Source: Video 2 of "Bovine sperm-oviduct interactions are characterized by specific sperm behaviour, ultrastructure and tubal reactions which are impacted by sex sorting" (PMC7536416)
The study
The authors open pieces of oviduct from slaughtered cows in diestrus, add frozen-thawed bull sperm, and film sperm on the living inner lining. They compare conventional sperm with sperm sex-sorted by flow cytometry, from the same bulls, as a model of mechanical, chemical and time stress.

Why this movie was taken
It is the sex-sorted counterpart of a movie of conventional sperm. It looks down on the inner surface of the ampulla, whose epithelium includes ciliated cells. About 1 million sperm were co-incubated with the tissue in HEPES buffer at 37 °C for 15 min. Single grey-scale panel, live imaging on an upright microscope, 40x water immersion objective; no fluorescence is shown. The printed clock runs from 0 to about 15 s; at which point of the 45 min observation period it was filmed is not stated. No scale bar in the frames.

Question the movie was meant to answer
How do sex-sorted sperm behave at the inner surface of the ampulla, in their position relative to the epithelium and in their head and tail movement?

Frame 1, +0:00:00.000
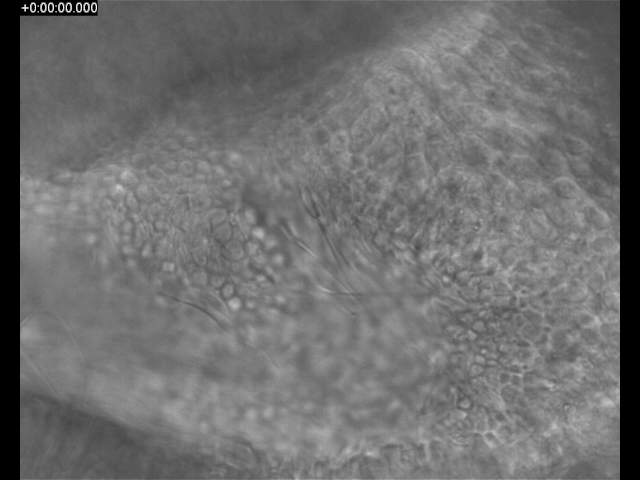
The tissue is the living lining of the cow ampulla, thrown into folds and covered by a sheet of ciliated and secretory cells. Cilia stir and move the luminal fluid, while secretory cells condition it. In cattle, other work shows that sperm bind by the head to ciliated cells, in the ampulla as well as the isthmus [PMC8544518], at a tangential angle in healthy tissue [PMC6659645]. The tail usually keeps beating, and binding helps preserve the sperm until capacitation and stronger flagellar beating release them. Sorting adds shear, dye, laser exposure and time, which could damage membranes or flagella or bring on capacitation-like changes. The movie therefore probes whether these sperm still settle on the epithelium, and how heads and tails move there.

At this moment the epithelium is an intact mosaic. Between two raised patches, several slender threads lie in a furrow, with another beside the smaller patch and a faint long curve over the lower slope. The clearest furrow thread broadens at its upper end into a faint open fork, as a bull sperm's flat, paddle-shaped head narrows into its neck. A dark, stout piece at the smaller patch's edge is probably a second head seen edge-on. The sperm are partly aligned, heads up the furrow and tails down it. A still frame cannot show whether a head is attached or a tail is beating.

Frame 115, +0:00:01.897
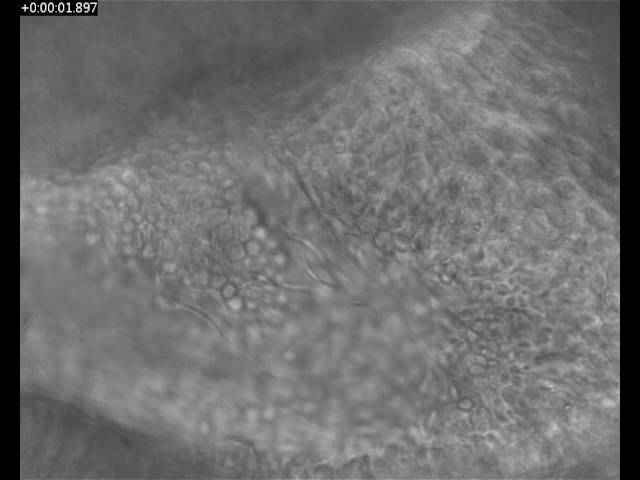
The sperm in the furrow beat their tails while their heads stay beside the epithelium. Within two seconds the threads bend, shift and change spacing, yet the group remains between the same two raised patches and the cells around them barely move, so tissue drift cannot explain it. Several threads span five or more cell widths, far too long for cilia. Dynein-driven sliding of microtubules powers such bending, so these sorted sperm have kept working flagella. Each repeats its own cycle roughly 20 to 25 times a second, judged from the clock's slightly uneven frame intervals.

At the furrow's upper end one sperm's front alternates several times between a dark, narrow bar and a paler forked outline, as a flat head would when it rolls from edge-on to face-on. The sperm beside the smaller patch shows the same dark bar, coming and going at about 22 Hz, so it beats as regularly as its neighbours. Heads that stay put fit binding by ciliated cells, but crowding in the furrow could also hold them. Along the furrow's far margin, fine streaks change over nearly still cells, probably cilia beating at a similar rate.

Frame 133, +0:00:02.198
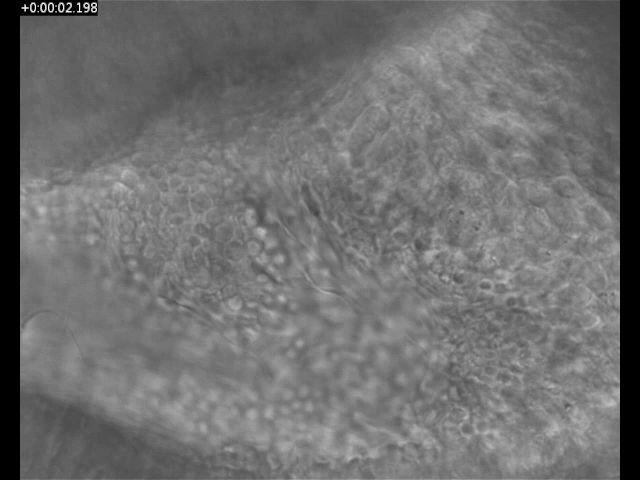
The sperm keep beating in place, and their flagella are faster than widely spaced views suggest. In the furrow, threads rearrange within a few hundredths of a second, the time of one stroke at about 20 to 25 beats per second, yet the bundle stays between the same two patches and none visibly swims away. Over the smooth slope, another sperm's tail curls into a wide arc, flattens and arcs again about 0.13 s later. At its rate of roughly 22 Hz about three whole beats fit into that interval, so this is not a single slow stroke. Its staying there suggests a restrained head, which lies out of view.

The dark front of the sperm beside the smaller patch also vanishes and returns, as expected of a head that rolls or tilts with each beat. By the end the cells of the smaller patch and the slope have begun to sharpen and shift slightly, while those of the larger patch soften a little. The folded tissue has probably tilted or moved through focus, so this is not remodelling of the epithelium.

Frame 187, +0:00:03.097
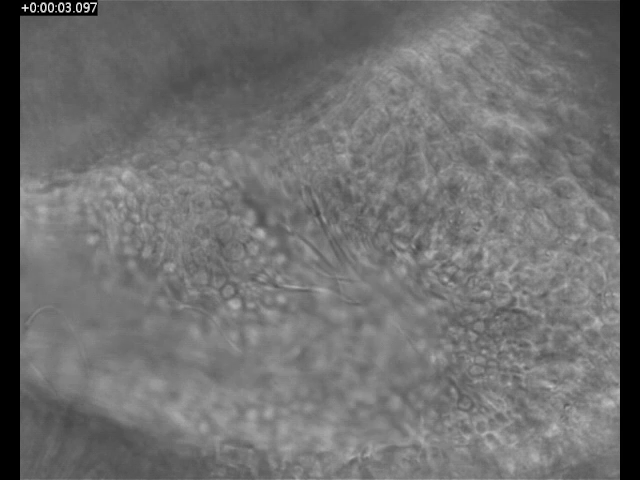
The furrow sperm keep beating through a brief movement of the tissue under them. Between about 2.1 and 2.9 s the slope and the smaller patch come sharply into focus and then relapse, the smaller patch shifting one way and the larger patch slightly the other. The fold has probably flexed, or the focal plane dipped toward the slope. The cell mosaic is the same afterwards, so nothing was rearranged, and the sperm fronts are back beside the same cells.

The tails spread like a fan rather than a parallel bundle. One crosses the furrow from the smaller patch, is lost from view and lies there again about 0.13 s later, after roughly three beats. Its visible stretch spans about six cell widths, only part of the whole sperm. The tail on the slope re-arches in nearly the same place, and another curves off the lower edge of the smaller patch. The tails stand out best when the slope cells are blurred, so they project into the lumen while the heads lie against the fold. The stout dark front beside the smaller patch keeps reappearing, which favours a held head, although trapping in the fold remains possible.

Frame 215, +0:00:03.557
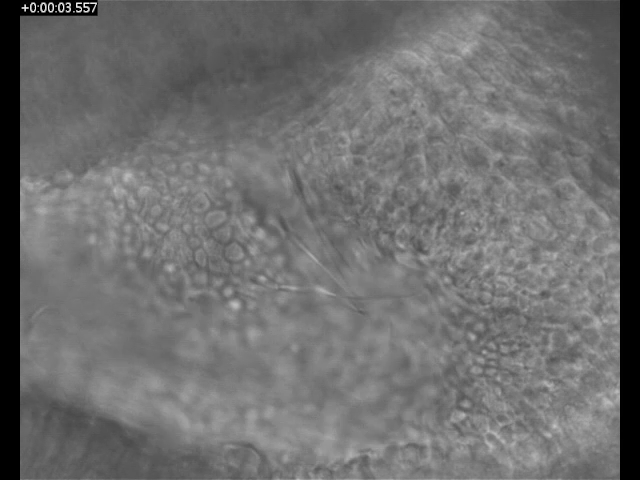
The furrow sperm keep beating and remain held, and their heads can now be placed. Over this half second their tails spread, bunch and straighten; by the end one lies almost straight down the furrow, while another, from the smaller patch, crosses its mouth and overlaps a furrow tail. At the furrow's upper end a stout, dark piece leads into a tail. It has a bull sperm head's size relative to the rest of the cell, and in other views it turns into a pale oval that narrows to a neck, so it is a flat head seen edge-on. A second head lies lower in the furrow, against the smaller patch's margin. Both fronts lie in the fold and the tails sweep out of it. Contact with cilia is still not shown, so binding and trapping both remain possible.

The tail on the smooth slope shrinks to a short arc and the one at the smaller patch's edge is lost, as happens within single beats when a stretch swings out of focus. From about 3.3 s the slope cells are lastingly blurrier and the smaller patch's polygonal borders clearer, because the focal level has settled differently; the cells have not rearranged.

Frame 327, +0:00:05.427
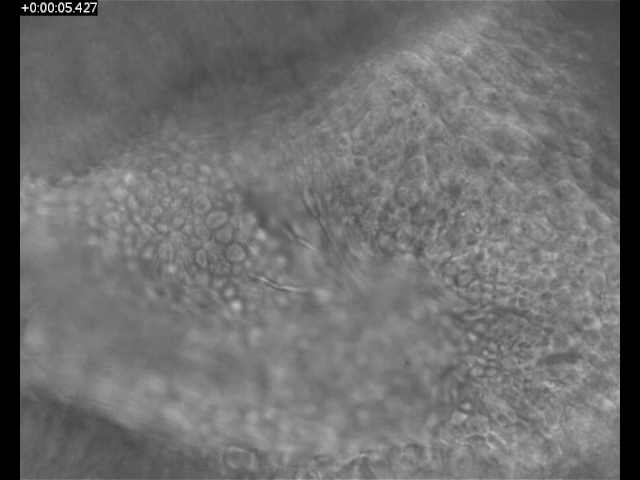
The furrow sperm are held at their heads while their tails beat. For nearly two seconds the same three fronts return beside the same cells: one at the furrow's upper end, one lower in the furrow by the smaller patch, and one at that patch's edge. Their finer ends sweep, bunch and drop from view. The upper head turns between a dark bar and a pale oval on each beat and slides by up to most of its own length, so the hold allows rolling and rocking. Tethering to flexible cilia would give such freedom, but a head loosely wedged in the fold could look the same.

The tails at the smaller patch's lower edge and on the far slope come back after fading, so they had not detached or stopped. A faint filament that changes direction near the larger patch is, at least in the clearest views, the far end of the patch-edge sperm's tail, which reaches right across the furrow's mouth. Fine streaks shift over that patch's still cells, probably cilia, while the epithelium stays intact.

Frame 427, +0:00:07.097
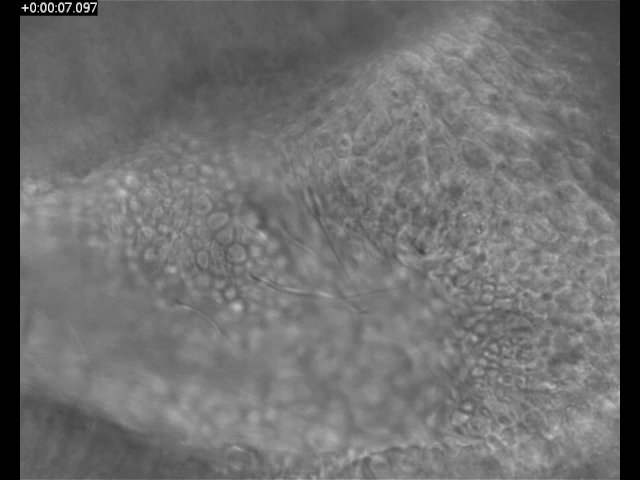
The furrow sperm stay put while their tails keep beating, and their staying power now counts as evidence in itself. Free-swimming bull sperm typically cover about one to two body lengths per second, and cilia in bovine ampulla can carry loose particles past at over 100 µm per second [PMC4832340], so seven seconds would take unrestrained sperm well out of this furrow. The heads in the furrow and at the patch edge return to nearly the same places while finer parts spread, cross and fade. The sperm below the smaller patch behaves alike, its front appearing by turns as a short dark-and-pale piece and its tail as an outward curve. This repetition at some 20 to 25 beats per second shows restraint at the front, through binding or wedging, without proving contact with a ciliated cell.

A short dark piece recurs beyond the furrow where tails cross, probably the far part of the lower furrow sperm's tail bending through focus. The tails bend mostly gently, without obvious sustained deep whipping; that fits sperm that are not hyperactivated, though the oblique view hides bending in depth. The epithelium stays intact.

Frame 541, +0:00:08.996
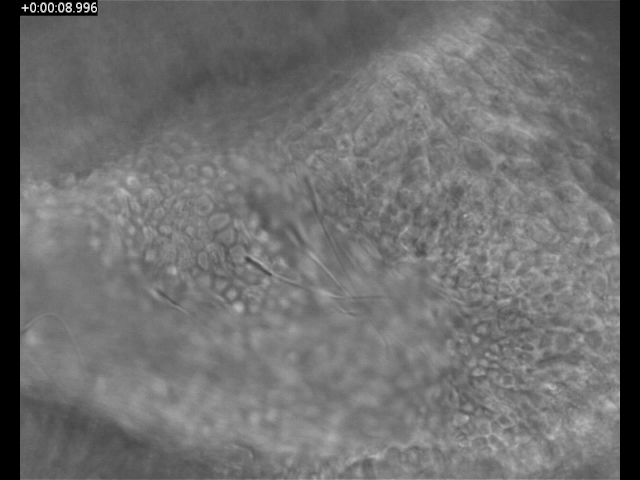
The furrow sperm still beat in place, and the patch-edge sperm shows its head clearly at the smaller patch's margin. As its tail drops out of the sharp plane and returns, this sperm shows a stout, dark front ending against a rounded, sharply outlined epithelial cell, with the tail running toward the lumen. The piece takes up about a seventh of the visible sperm, right for a bull sperm head seen edge-on. That is what a head bound to the surface would look like, although apparent contact from above does not prove binding or show which cell it touches.

The head tip swings by a little under half a head length between beats and comes back, so the hold is a pivot rather than a rigid clamp. The head below the patch and the two in the furrow point much the same way, suggesting alignment by the fold or flow.

A furrow tail at one point runs straight into the short dark piece beyond it, so that piece is the far part of the tail, not a head. The slope tail's arc also returns. No visible sperm is seen leaving, and the epithelium remains intact.

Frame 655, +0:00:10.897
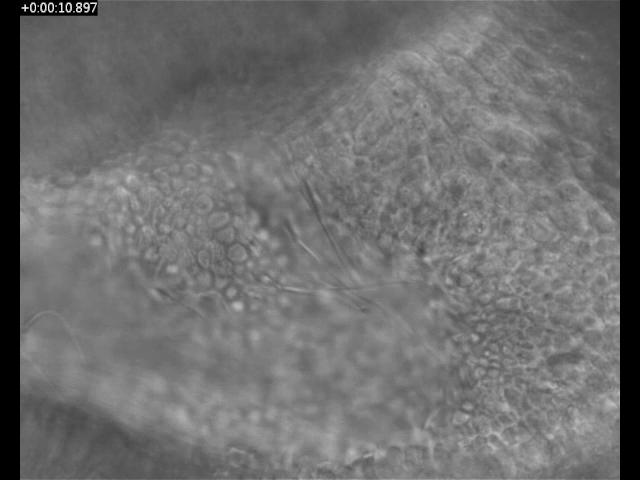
The sorted sperm still beat in place after almost 11 seconds, and the patch-edge sperm's head is still at the smaller patch's margin. Its stout dark front flashes up repeatedly in this interval, at about 9.97, 10.47 and 10.83 s, always against the same rounded, sharply outlined cell. In between it looks thinner or paired because the flat head tilts and rolls with a beat of about 21 to 22 Hz. It has not let go.

Its tail swings between a steep slant past the furrow's mouth and a long, shallow curve that crosses it toward the larger patch. That curve can be followed unbroken from the head, so it is one sperm, which passes over the far end of a furrow sperm's tail. The upper furrow head alternates between a pale oval and a dark bar, the lower one stays by the smaller patch, and the slope tail re-forms a similar arc, so restraint fits all of them.

Fine streaks along the larger patch's margin change over the cells at about 20 Hz, probably cilia beating beside the sperm; cilia in bovine ampulla have been measured at about 17 to 20 Hz [PMC4832340]. The epithelium shows no rearrangement.

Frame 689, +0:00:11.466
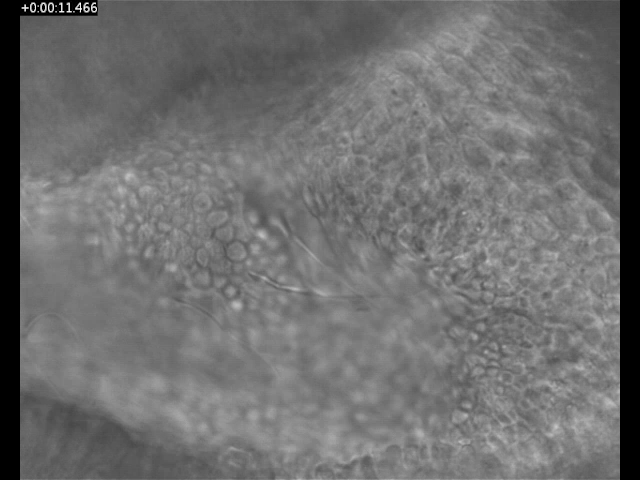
The patch-edge sperm keeps pivoting about a head that stays at the smaller patch's margin. The stout front comes and goes in almost the same place beside the rounded, outlined cell: a dark bar when edge-on, a thinner or paired outline as it turns. It tapers into a tail that alternates between a steep slant and a long, shallow curve across the furrow's mouth. Beating at about 21 to 22 Hz, it completes a cycle in under 50 ms, so views 0.1 to 0.2 s apart skip several strokes. Binding to ciliated cells would hold the head this way while leaving it free to rock; wedging between cells of the fold is less likely for a head seen so openly at the margin, but contact itself is not resolved.

The furrow tails blur, spread and sharpen again around their heads, and the tail below the patch curves outward once more; no visible sperm leaves. On the larger patch, fine streaks change over the cells, and a dark arched band flickers without travelling, probably tufts of beating cilia moving through focus. The epithelium thus seems alive as well as intact.

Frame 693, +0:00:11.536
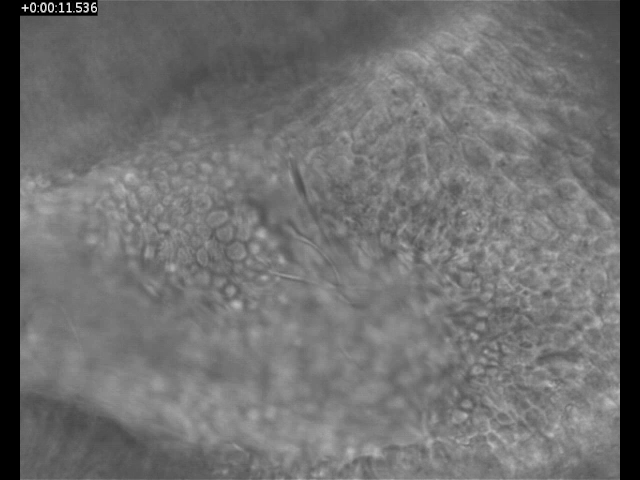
The sperm at the furrow's upper end rolls its head, caught here within a single beat or two. Its front is first a pale, open oval narrowing to a neck, the flat face of a paddle-shaped bull sperm head; about 30 ms later it is a dark, stout bar a little higher up the furrow, beside the larger patch, and 40 ms after that it still lies there with a fine tail running down from it. The bar is about as long as the head at the smaller patch's edge, so it is the same kind of structure turned edge-on. Oval and bar alternate once per cycle at about 25 Hz, so the head both rolls and slides by part of its length rather than arriving from elsewhere. Whether it spins fully round or rocks back and forth cannot be told, and no contact with a ciliated cell is resolved.

The lower furrow sperm's tail changes from nearly straight to bowed, while the patch-edge tail vanishes and returns shorter. The slope tail opens from an arc to a short, straighter trace. Each beats at its own rate.

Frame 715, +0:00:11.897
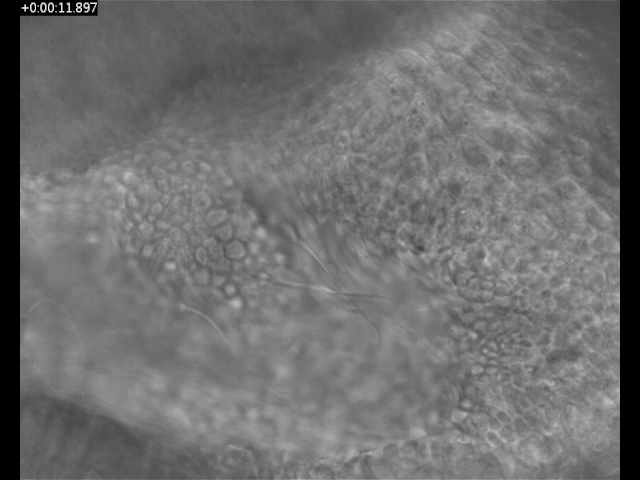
The sperm at the furrow's upper end goes on rolling and rocking on a loose hold. Its dark, edge-on head thins, opens into the pale oval, turns sharp and dark again beside the larger patch, then is lost once more by the end. At about 25 beats per second this interval holds some nine such cycles, so each disappearance is part of the beat. The head slides along the furrow during every cycle but returns to the same place, as expected if a flexible tether holds it against its own flagellum. Whether ciliated cells provide that tether remains unresolved.

The tail below the smaller patch switches from a straight, dark trace to a bright outward curve from a similar start, so it too is bending in place. The patch-edge tail ends as a long, shallow line across the furrow's mouth, overlapping the far end of a furrow tail.

On the larger patch, marginal streaks fan out and shift over the cells, as beating cilia would. A dark band several cells long there broadens, fades and thins in place, probably cilia, though a sperm out of focus is also possible.

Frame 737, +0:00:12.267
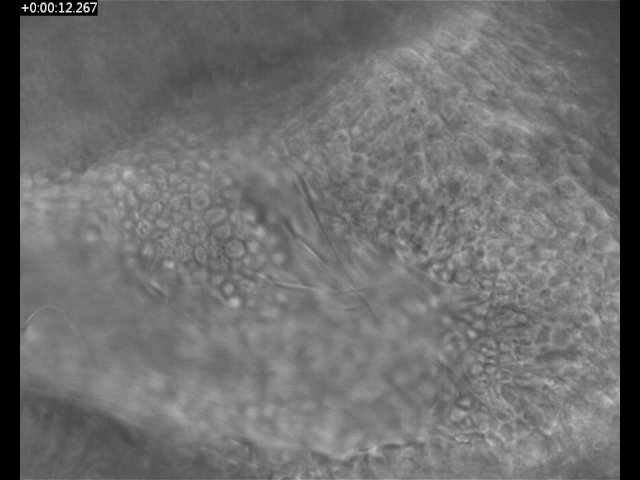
The upper furrow sperm's head accounts for the moving dark pieces there. Within each beat of about 40 ms a single head runs through a repeating set of views: a dark bar high in the furrow, then two nearly parallel lines lower down, which are the rims of the flat head seen face-on, joined at the neck to the tail. Bar and rims differ in position by roughly two-thirds of a head length, so a piece that seems to jump down and back between widely spaced views is one head rolling and sliding on its hold, with another thread alongside at times. The place it returns to does not change, so the front is restrained but not rigid.

The tail below the smaller patch alternates between a short dark front and a longer outward trace, while the patch-edge tail swings from a steep slant to a shallow line; at about 20 to 22 Hz, several beats pass between such views. This steady rhythm indicates flagella still powered by ATP.

The larger patch's dark band repeatedly sharpens and blurs without travelling; its identity is unresolved. The whole tissue is drifting slowly here and carries the sperm heads with it; the epithelium stays intact.

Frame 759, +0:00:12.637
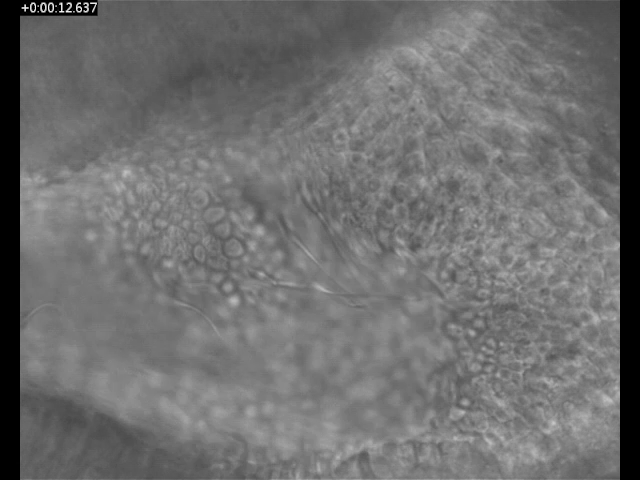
A sperm probably beats along the larger patch's lower margin too, so the sperm beside this epithelium are not confined to the furrow. A fine thread there runs from below the furrow's mouth toward the patch's lower cells, faint at first, clear about 0.13 s later, gone, then back after another 0.14 s. It is too long and solitary for cilia, as expected of a tail sweeping through focus from a restrained sperm. Its flicker is fast, roughly 21 to 24 Hz but less regular than its neighbours', so several beats pass between these appearances. No head is seen.

The patch-edge tail again swings steep and returns to a shallow line crossing about nine cell widths. That is about seven times the head's length, or some 55 µm if the head is 8 µm long [PMC8544518], close to one whole bull sperm seen obliquely, so a second sperm is not needed. The tail below the smaller patch re-forms its outward curve, and the slope arc returns.

Streaks at the larger patch's lower margin fan out at the end, probably beating cilia. Its dark band becomes patchy without travelling, so it remains unidentified.

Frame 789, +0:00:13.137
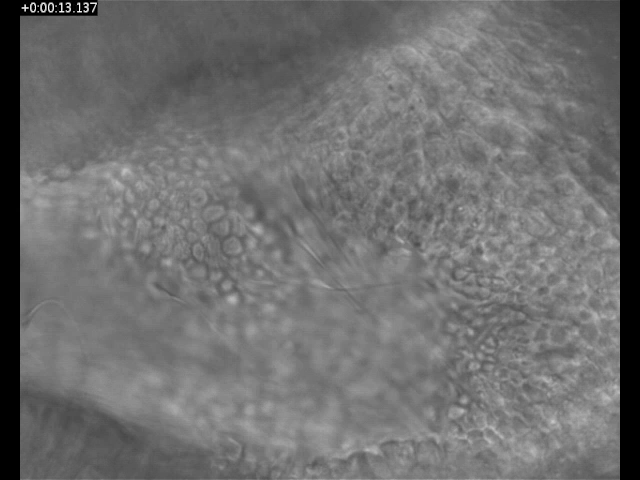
The sperm below the smaller patch is restrained at its front, its head rolling or tilting while its tail beats. Its short front piece, half dark and half pale, appears in nearly the same place twice, about 0.33 s apart; between these, a curved tail extends outward from near that piece's far end. At this sperm's rate of about 20 Hz, some six or seven beats pass between the two views. Followed through the cycle, the front is a blurred head with two rims that narrows into the tail, then drops out of focus as the near tail sharpens, so the head dips and turns with each stroke. Contact with a ciliated cell is not resolved.

On the larger patch, a dark, tapered body about two cells long narrows, fades, broadens and narrows again without moving off: either a tuft of beating cilia or a rocking sperm whose tail is out of view.

The fine thread at that patch's lower margin comes and goes irregularly. The furrow and slope tails keep changing shape locally, no visible sperm leaves, and the epithelium remains intact.

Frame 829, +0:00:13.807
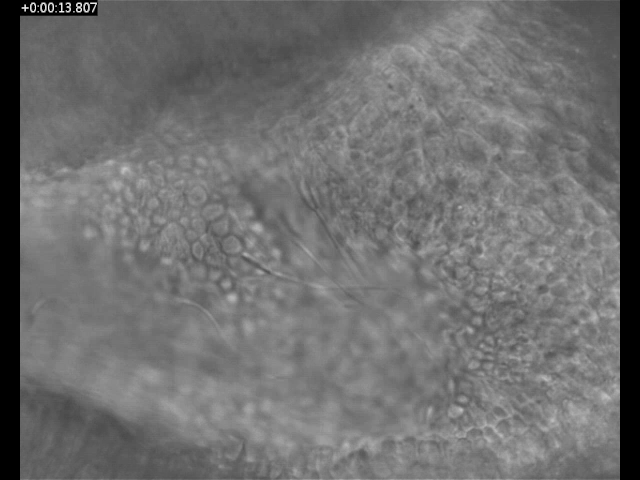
The patch-edge sperm still pivots about a held head. Its stout front returns beside the same outlined cell at about 13.27, 13.67 and 13.81 s, while its tail alternates between a steep slant and a shallow curve. At 13.27 and 13.50 s the tail can be followed almost without a break from the smaller patch across the furrow's mouth toward the larger patch, which shows nearly a whole sperm, its head on one fold and its tail tip free in the lumen. Binding is the likely restraint but is still not shown.

The sperm below the smaller patch shows its outward curve at about 13.27, 13.61 and 13.81 s, and the fine thread at the larger patch's margin is visible at the same times. The two do not share a rhythm: the sperm below the patch beats at about 20 Hz, the patch-edge sperm at about 21.5 and the upper furrow sperm at about 25. Different rates mean separate flagella, neither a common shake of the tissue nor locked beating, so those shared moments are probably coincidence.

At the furrow's upper end, the dark, edge-on head again leads into a long tail. The larger patch's band lengthens and breaks up without travelling, still fitting cilia or a rocking sperm. No visible sperm leaves.

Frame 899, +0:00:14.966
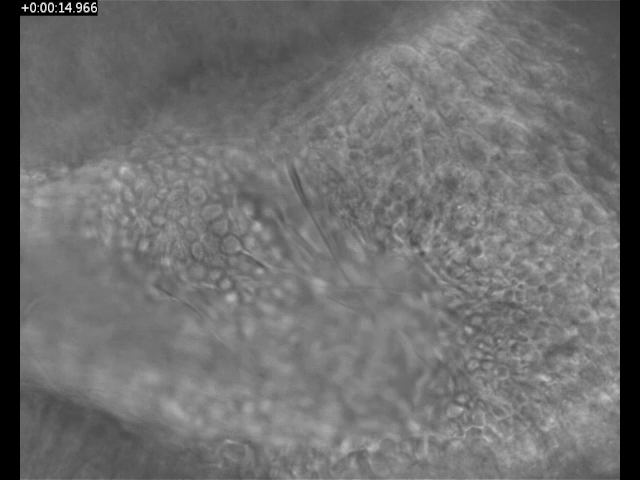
The sorted sperm are still beating in place as the clip ends, after about 15 s. At the furrow's upper end, the dark, edge-on head is sharp at 14.77 and 14.97 s, with a tail running straight down from it; at 14.70 and 14.93 s it is lower and paler, with two rims. This is the same roll-and-slide cycle, so the higher position is one phase of the beat, and neither a shift of attachment nor a new sperm is needed to explain it.

The patch-edge tail fades at 14.01 s, then returns with a second strand at the furrow's mouth. That strand is the far end of the lower furrow sperm's tail, which crosses it. The patch-edge sperm ends as a short, steep dark head beside the same outlined cell. Below the smaller patch, the outward curve gives way to a straighter, darker tail.

The tissue has drifted over the last few seconds by nearly half a head length, and the heads have gone with it, as anchored cells would. Overall, these sperm stay at intact epithelium with heads that roll and rock and flagella that beat at about 20 to 25 Hz, mostly with gentle bends. That fits heads held by ciliated cells, though the contact itself is not resolved. This clip alone cannot show whether sorting altered that behaviour.

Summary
The ampulla's epithelium is a surface of ciliated and secretory cells; in other bovine work, sperm heads bind the ciliated cells, at a tangential angle, while dynein-driven tails keep beating [PMC6659645]. Here, several sorted sperm stay at intact epithelium for 15 s. Two heads lie in a furrow between two raised patches, one at the smaller patch's edge and one below it; a tail also beats over the slope, its head out of view, and one probably beats along the larger patch's margin by 12.6 s. Each head returns to the same cells, turning from a dark edge-on bar to a paler face-on oval or paired rims once per beat (clearest at 11.2–11.7 s), and slides by part of its length. Each sperm keeps its own steady rate, from about 20 to about 25 beats per second. Between 2.1 and 2.9 s the fold flexes or passes through focus, and from about 10 s the tissue drifts slowly; the heads stay with it both times. Fine streaks over the cells are probably cilia, beating at roughly 20 to 24 Hz. No sperm is seen arriving or leaving, and the epithelium does not rearrange.

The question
The movie answers most of it. Sorted sperm lie with their heads at the ampullar epithelium, in a furrow and along patch margins, and their tails point into the lumen (0, 3.56, 10.83, 13.27 and 14.97 s). The tails beat continuously at about 20 to 25 Hz with mostly gentle bends, so these sperm are vigorous and show no obvious hyperactivation. The heads are not rigidly fixed: they roll and rock about a held position. This is how sperm bound to cilia would behave, and the supplement's title calls it binding, but the head-to-cilium contact is not resolved and wedging in the fold remains possible for the furrow pair. The rates rest on the clock's uneven frame intervals, because ordinary frame-to-frame viewing makes the beat look several times slower than it is. The proportion bound cannot be judged. The paper's clip of conventional sperm shows local beating of sperm and cilia over about 17 to 26 Hz, so no gross slowing is evident here, but fields and cells are not matched.

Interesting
The upper furrow sperm's head rolls and slides about two-thirds of its length on every beat, yet always comes back (11.2–11.7 and 14.5–14.97 s). If its head is tied to the tips of cilia, the tether could be bending with them; the cilia beside it probably beat at about 23 Hz and the sperm at about 25 Hz, so the cilia do not set its rhythm. Whether it spins fully or rocks is unknown. High-speed three-dimensional imaging with labelled head and cilia would tell, and so would stopping the cilia.

The sperm point much the same way (0, 10.83 and 14.97 s). The fold, ciliary flow or clustered binding sites could align them. Compare sperm orientation with tracked-bead flow, before and after stopping cilia, and on flat epithelium.

The patch-edge head ends beside a smooth, sharply outlined cell (10.83, 13.63 and 14.97 s). If that cell is secretory, sperm may sometimes contact non-ciliated cells; the head could equally lie on a neighbour. My confidence is low. Label sperm heads, cilia (acetylated tubulin) and secretory cells, then image in three dimensions.

